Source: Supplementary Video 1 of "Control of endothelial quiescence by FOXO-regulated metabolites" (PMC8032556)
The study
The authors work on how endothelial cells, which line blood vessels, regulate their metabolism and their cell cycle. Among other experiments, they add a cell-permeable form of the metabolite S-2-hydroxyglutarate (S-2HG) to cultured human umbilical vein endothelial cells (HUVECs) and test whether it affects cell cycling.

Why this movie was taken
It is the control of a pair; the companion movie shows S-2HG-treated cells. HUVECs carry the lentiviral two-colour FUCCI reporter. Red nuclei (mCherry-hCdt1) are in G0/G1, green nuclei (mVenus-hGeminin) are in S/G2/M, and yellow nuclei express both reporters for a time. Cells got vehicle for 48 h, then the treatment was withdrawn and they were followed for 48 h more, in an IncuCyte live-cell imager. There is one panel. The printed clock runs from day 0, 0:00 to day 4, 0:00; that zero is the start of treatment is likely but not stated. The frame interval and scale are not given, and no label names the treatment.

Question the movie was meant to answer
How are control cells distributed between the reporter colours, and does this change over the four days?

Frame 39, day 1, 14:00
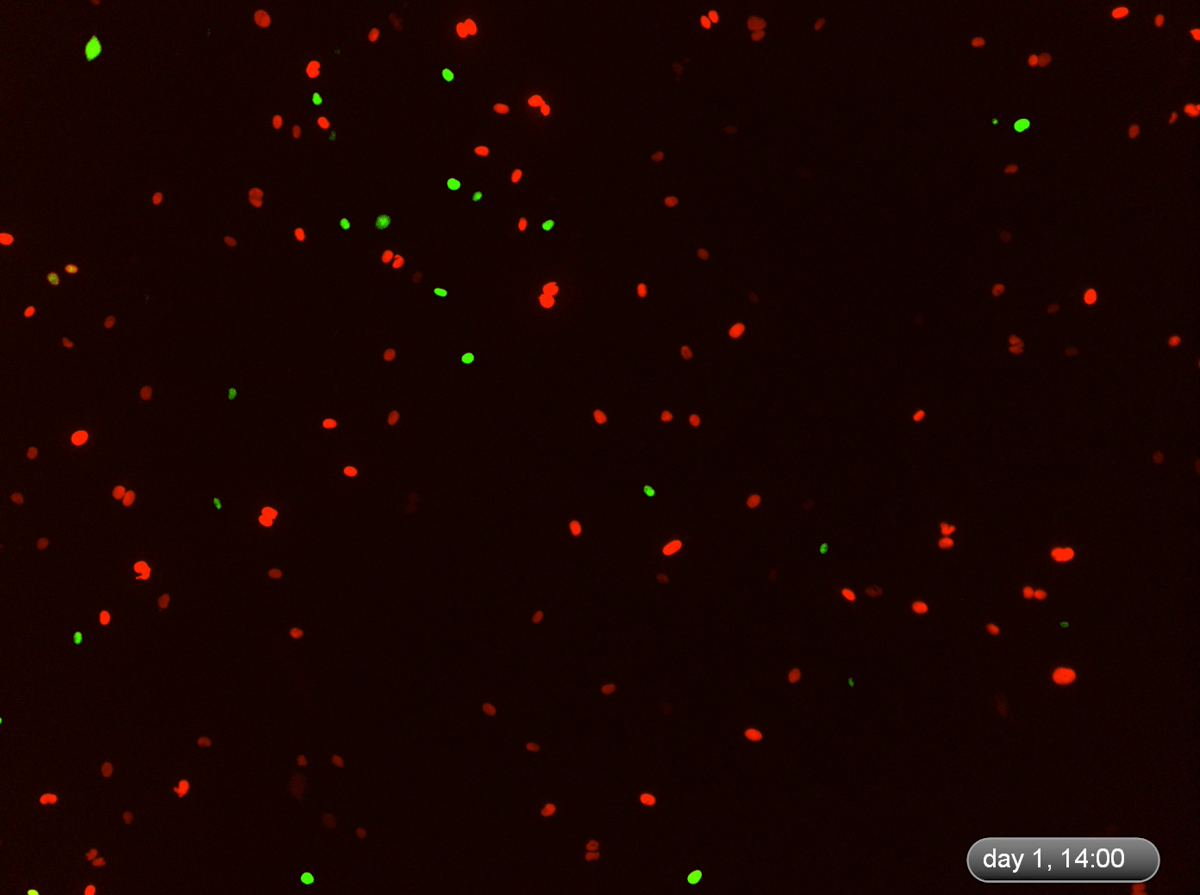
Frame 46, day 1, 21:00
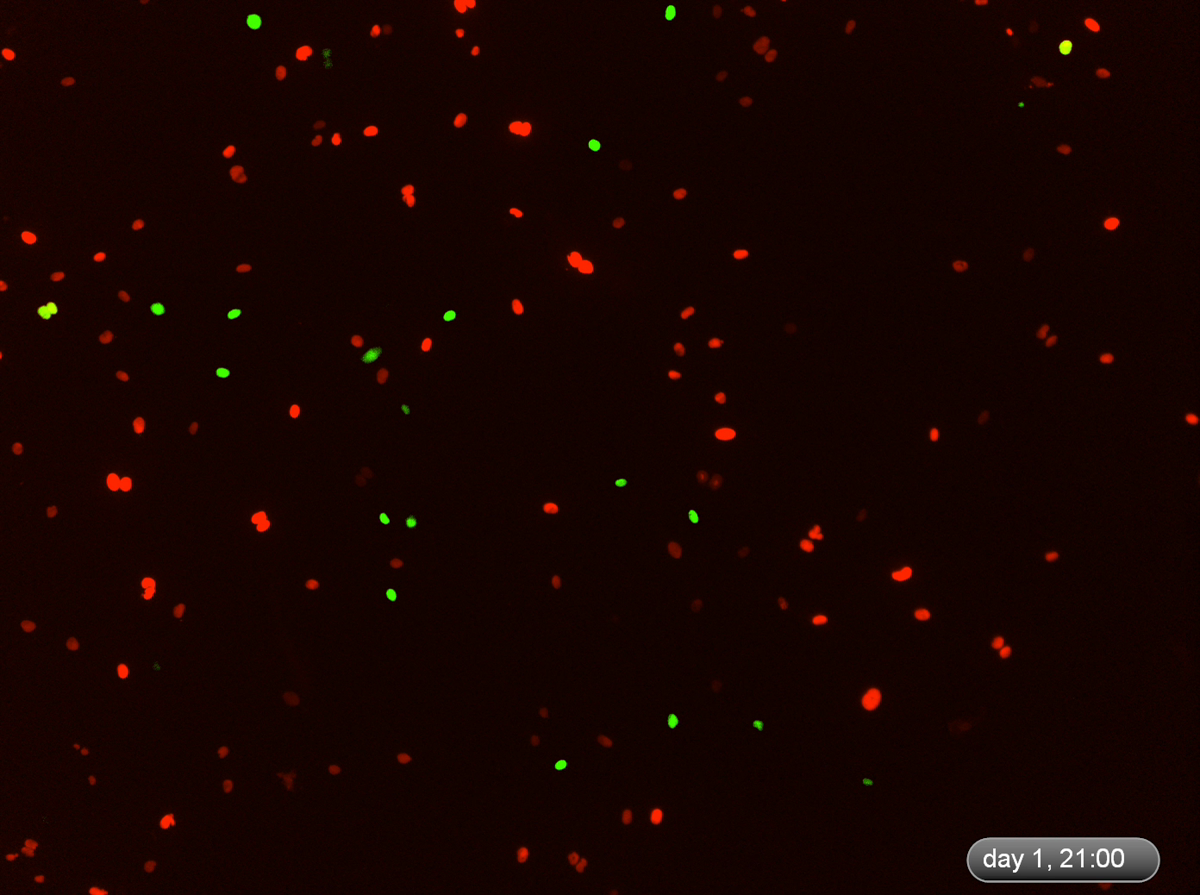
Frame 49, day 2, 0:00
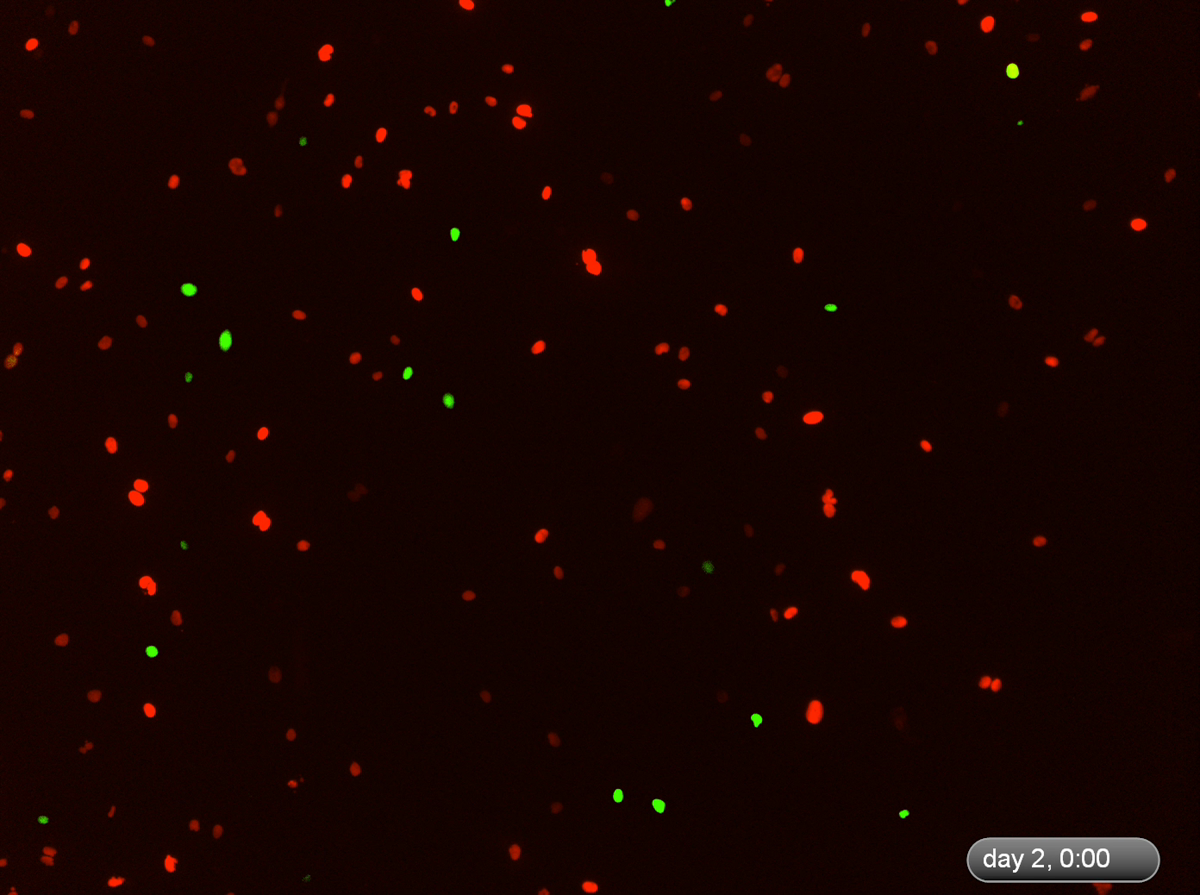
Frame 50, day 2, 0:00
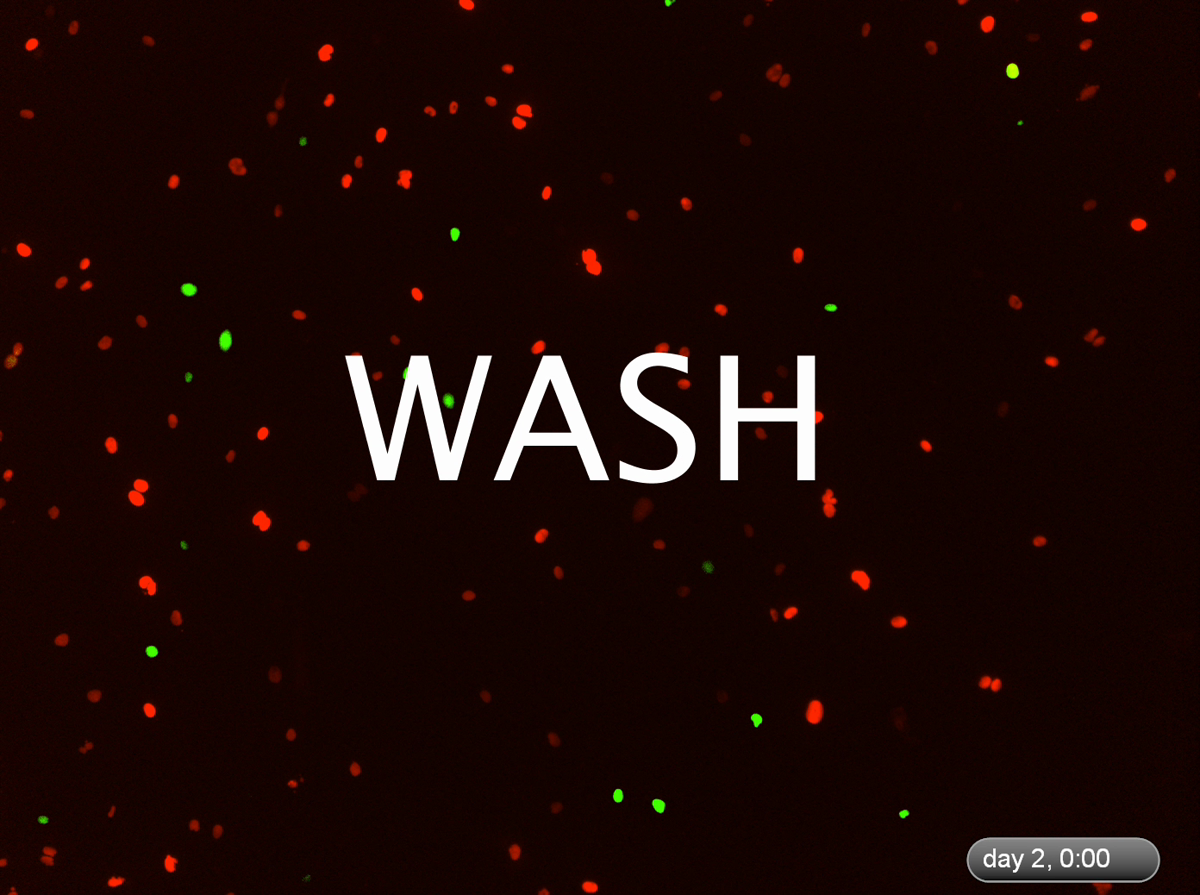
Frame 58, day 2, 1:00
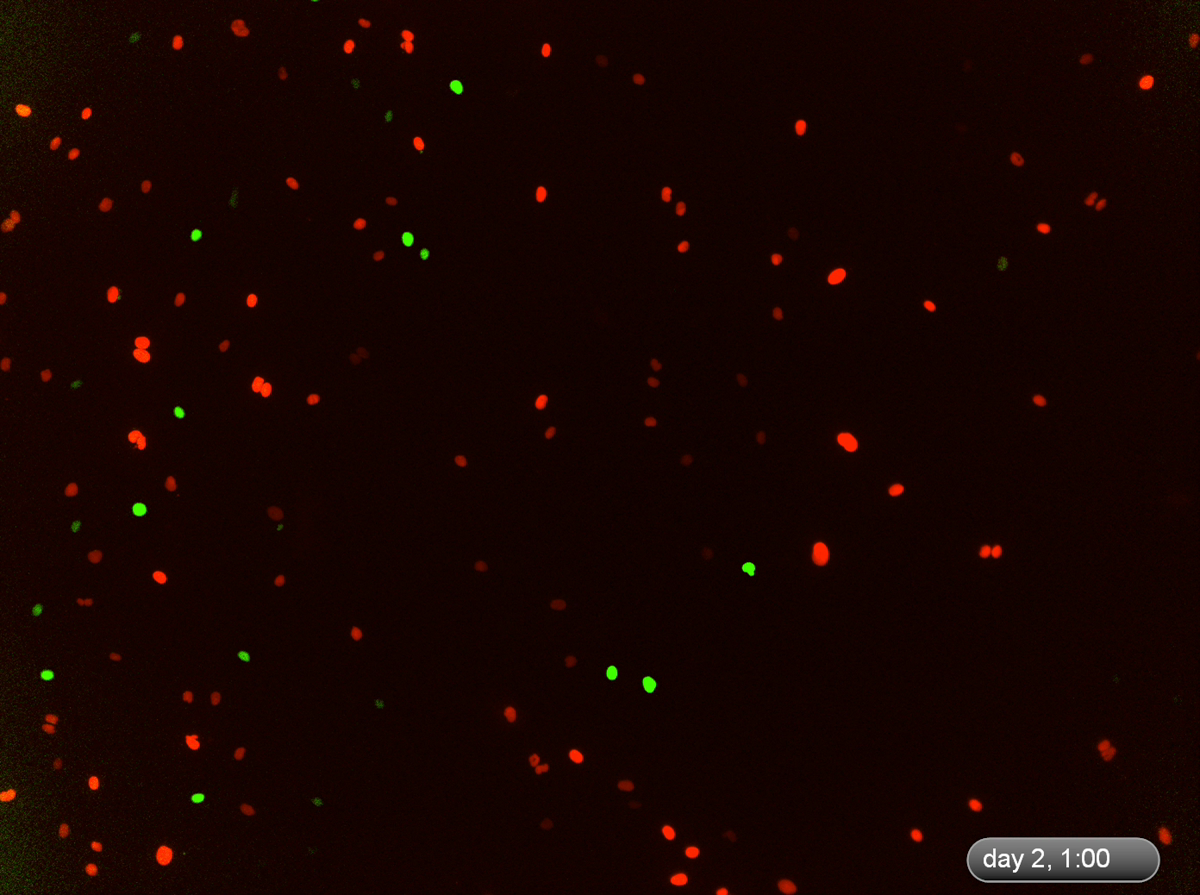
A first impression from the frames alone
Double-positive pairs lose hGeminin over hours and return to hCdt1 without visible division. Seen: three separate paired or lobed bodies gain hGeminin while holding hCdt1. They keep both for hours, then lose hGeminin gradually with no swelling, rounding or extra nuclei. In the bottom-centre pair one nucleus reverts about an hour before the other and they move apart. Established: hGeminin normally falls at mitosis, and premature APC/C-Cdh1 activation in G2 can remove it without division, typically downstream of p53/p21. Inference: these may be G2 exits into a 4N arrested state, or binucleate cells. All three being paired or lobed suggests sisters sharing inherited damage, or earlier failed cytokinesis. This happens in the vehicle control, so some apparent G0/G1 cells could be 4N. Edge cropping weakens the first case, and death is possible in the second.

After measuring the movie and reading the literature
Meeting endothelial nuclei may share cell-cycle reporters
Two pairs of separate vessel-lining cells with unequal red nuclei met, both nuclei of each pair turned yellow, evened out their colours and returned to red without dividing, which suggests, but does not prove, that the cells joined their contents.

FUCCI nuclei should go red, briefly yellow, green, then divide. The first reader saw three control bodies turn yellow and return to red undivided. All three are real, and the same review finds yellow nuclei that do divide.

What cannot be tested here comes first. There is no membrane or cytoplasm marker, so fusion is unproven, and no DNA label, so a 4N state is neither shown nor excluded.

The description needs correcting. Both 'pairs' begin as separate nuclei, 101 and 59 px apart, with unequal red. After meeting, both colours even out. In the left pair, hGeminin agrees within about 10% over frames 38-42 and falls together between 48 and 49; red ends 145 v 143. Unrelated nuclei turning green within 4 h of each other match that well in 0 of 15 control and 2 of 21 companion pairs. In the bottom pair the dim nucleus doubles its red within 2 h of contact, more than optical bleed gives. Of 17 other unequal contacts flagged in the control, 12 hardly narrow.

This makes shared inheritance or failed cytokinesis a poor account of the pairs and suggests shared cytoplasm, at about 0.45. Several results go against it. Total red is not conserved: it rises in the left pair, where the redder nucleus does not fall, and drops in the bottom pair. Two other contacts lose red in the bright nucleus with little partner gain, and one of them then fragments. Red converges in 8 of 72 and 7 of 70 control pairs that never touch. Left nucleus A starts hGeminin before contact. The bottom nuclei later move 192 px apart and diverge in green, which rules out simple permanent fusion there. Single nuclei in the S-2HG companion also revert undivided (tracks 231, 677), so independent abortive S/G2 entry is nearly as likely, at about 0.4.

The lobed body differs. It is large and red from frame 1, pulses hGeminin at frames 62-73 and survives; a similar body pulses in the companion. It is probably polyploid or multinucleate.

The paper plots only a population ratio for this experiment (Fig. 2g) and shows a scheme in Extended Data Fig. 3. The nearest paper read is Fucci imaging of fusing osteoclast precursors. Mixing two differently labelled HUVEC populations, with a membrane dye, would decide it.

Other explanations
1. Independent abortive S/G2 entry in neighbours that meet, with red equalising by turnover. For: single nuclei 231 and 677 do it alone; red not conserved; chance red convergence 8/72 and 7/70. Against: green match 0/15 and 2/21 by chance. About 0.4.
2. G2 exit into a 4N state (first reader). For: 3 of 3 bodies lose hGeminin without mitosis. Against: DNA unmeasured; does not predict equal red. Can coexist with sharing. About 0.25.
3. Sisters or failed cytokinesis. Against for 2 of 2 pairs: 59-101 px apart with unequal red beforehand (distant sisters not excluded). About 0.05 for pairs, 0.5 for the lobed body's origin.
4. Dying-cell fluorescence. Against: 3 of 3 persist as red nuclei. About 0.03. Another touching pair does fragment, without a green phase.
5. Optical bleed. Against: a check. About 0.03.

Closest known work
PMC4751386 (passages read) is nearest: Fucci-expressing mouse osteoclast precursors, time-lapse of cell fusion and incomplete cytokinesis. Same: Fucci imaging of joining cells. Left as new: untreated endothelial cells, colours equalising between two nuclei, and non-mitotic return to red (2 pairs, fusion unproven).
PMC13362034 (passages read): HUVECs made multinucleate with PEG; no live FUCCI.
PMC8032556 (source, passages and two figures): no pair fates.
PMC5256027 (abstract opening): HUVEC fusion with cancer cells. PMC5177773 (abstract opening): FUCCI in polyploid giant cancer cells.
Searches for endothelial premature APC/C-Cdh1 and endothelial self-fusion returned no match; open titles and abstracts only.

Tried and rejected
Automatic tracking merges touching nuclei, so pair traces were hand-seeded. First contact searches gave too few usable contacts; a looser one gave 19 in the control and 2 in the companion. Most call-44 contacts were not checked by eye; two were, and new divisions or jumps explain some others. In the companion, one contact narrows 0.86 -> 0.05 but ends saturated, and one 1.74 -> 1.25 over f97-100; a check scored that same contact 1.62 -> 1.54, so these ratios carry error. Companion tracks 217, 249, 288 and 384 were not counted (edge, swap or shape doubts). Round green nuclei that appear to fragment in the companion (f21-29) were noted, not pursued. A three-nucleus cluster (f58-85) is saturated and not used.

